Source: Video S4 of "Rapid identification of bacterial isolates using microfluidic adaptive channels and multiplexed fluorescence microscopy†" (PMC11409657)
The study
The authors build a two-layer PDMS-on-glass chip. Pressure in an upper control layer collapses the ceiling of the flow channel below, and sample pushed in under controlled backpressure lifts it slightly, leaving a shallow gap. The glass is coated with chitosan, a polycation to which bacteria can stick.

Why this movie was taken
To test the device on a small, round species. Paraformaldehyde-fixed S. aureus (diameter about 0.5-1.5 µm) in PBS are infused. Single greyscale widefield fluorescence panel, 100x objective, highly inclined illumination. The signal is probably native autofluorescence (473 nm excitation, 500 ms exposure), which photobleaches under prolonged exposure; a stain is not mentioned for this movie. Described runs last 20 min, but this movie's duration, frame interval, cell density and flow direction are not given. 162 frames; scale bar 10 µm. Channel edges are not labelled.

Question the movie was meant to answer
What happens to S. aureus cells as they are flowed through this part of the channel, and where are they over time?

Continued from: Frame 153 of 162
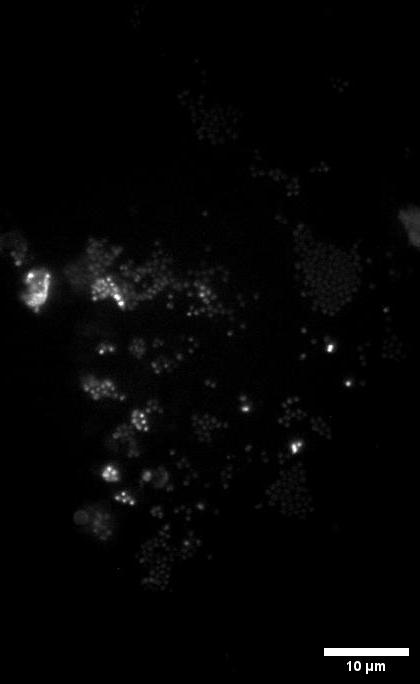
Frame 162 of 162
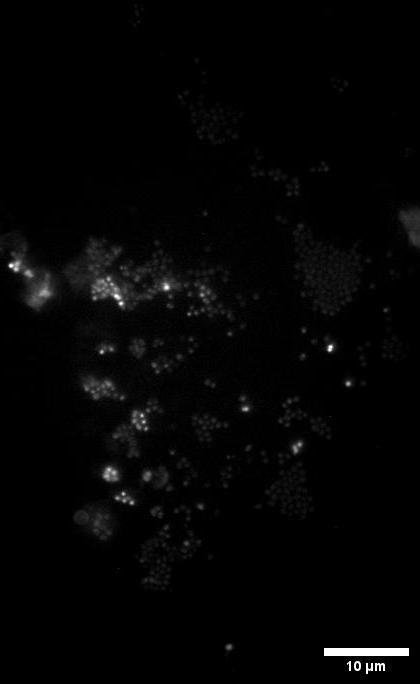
The flow keeps delivering *S. aureus* to the end, mostly against material already held. At frames 154-155 a tight group of about three cocci lodges between the far hazy clump and the large frame-150 body, then holds and dims. A bright coccus or pair joins the ring-like patch at frames 160-161 and persists at 162. In the last frame, another spot brightens in the gap between the three cocci and the large body, and a lone coccus appears on open glass far below; neither can be tested for retention.

The large body stays, with its end bead and two coccus-sized corner spots still in place, but its internal pattern changes. Light shifts within it at frame 154, and at frame 156 its bright rim gives way in one step to a blurred patch inside. Bleaching alone should not do this while neighbours stay sharp, so part of the body probably tilted, deformed or lifted, perhaps bumped by the three cocci that had just landed beside it. Its contact was therefore less rigid than its first frames suggested, though it was not torn loose.

The single-layer patches still keep their arrangement, so over this movie the region mainly accumulates cells, though chitosan adhesion and ceiling confinement remain inseparable.

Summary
Fixed *S. aureus* cannot grow, divide or swim, so flow, contacts and the ceiling determine where cells go. In this shallow gap, the negatively charged cocci probably stick to chitosan, become wedged, or do both. Single-layer patches and hazier clumps were present at frame 1; in the patches nearly every resolved cell kept its place through frame 162. Early arrivals were mostly single cocci or pairs, with some creeping before they stopped. Whole aggregates lodged at frames 51, 105 and 110, then resolved into cocci as they dimmed. Newcomers dimmed while the faint single-layer residents held or slightly gained signal, so photobleaching of freshly exposed cells fits better than a field-wide loss of focus. Contacts were not always firm: a compact body hopped about 8 µm between frames 63 and 64, the cluster from frame 103 pivoted at frames 115 and 118, and several visitors left within a few frames. Arrivals came in bursts, fastest at about frames 100-113 (roughly one per frame, against one every four or five frames before), with a lull and then a smaller rise after frame 137. Some dense bodies never resolved into cocci, including the disc from frame 112, and may not be bacterial. Elapsed times cannot be given because the frame interval is unknown.

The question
The movie answers this partly. It shows clearly that this region retains and accumulates *S. aureus*: patches hold their places throughout, while singles, small groups and aggregates join them or settle on open glass (compare frames 1, 60, 105, 127 and 162). Most lasting arrivals stop within a few frames, but retention is incomplete: a body hops between frames 63 and 64, a coccus at the ring-like patch is there at frame 81 and gone at 82, and spots on open glass at frame 104 are gone at 105. Fading alone does not mean loss, because many arrivals dim smoothly at a fixed site. The movie does not show how the original patches formed, what fraction of passing cells is caught, or whether chitosan or the ceiling holds them. Cells crossing between exposures could be missed.

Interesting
1. Larger aggregates lodge mainly on the side with hazy clumps, whereas the broad single-layer patches lie mostly elsewhere, and most slips and hops, though not all, have a component from the clump side toward the largest patch. Flow may therefore enter from the clump side and the gap may narrow along it, sorting cells by aggregate size; tapered microchannels can clog by sieving and bridging (PMC9803713). I am moderately sure of the pattern, less of the cause. Mapping gap height with dye and infusing beads of known sizes would test it.

2. Many newcomers stop against residents, sometimes just one coccus, and one spot at the ring-like patch caught a second cell at frame 89 after losing its first at frame 82. Captured cells may snag later ones by obstruction or surface contact. Confidence is low to moderate, because shared shallow spots or chance could do the same. Compare landing sites with randomized positions, then repeat with uncoated glass or teichoic-acid mutants, since teichoic acids promote *S. aureus* adhesion to other abiotic surfaces (PMC8584566).

3. Many cells arrive already joined, as rows or clusters. Incomplete separation after division, or clumping during fixation or handling, could explain this. I am fairly confident that the resolved clusters formed before reaching this region, but not of their origin. Mutants lacking the autolysin Atl form larger clusters (PMC7679415), so comparing live and fixed suspensions before infusion, with gentle sonication and such mutants, would distinguish these.

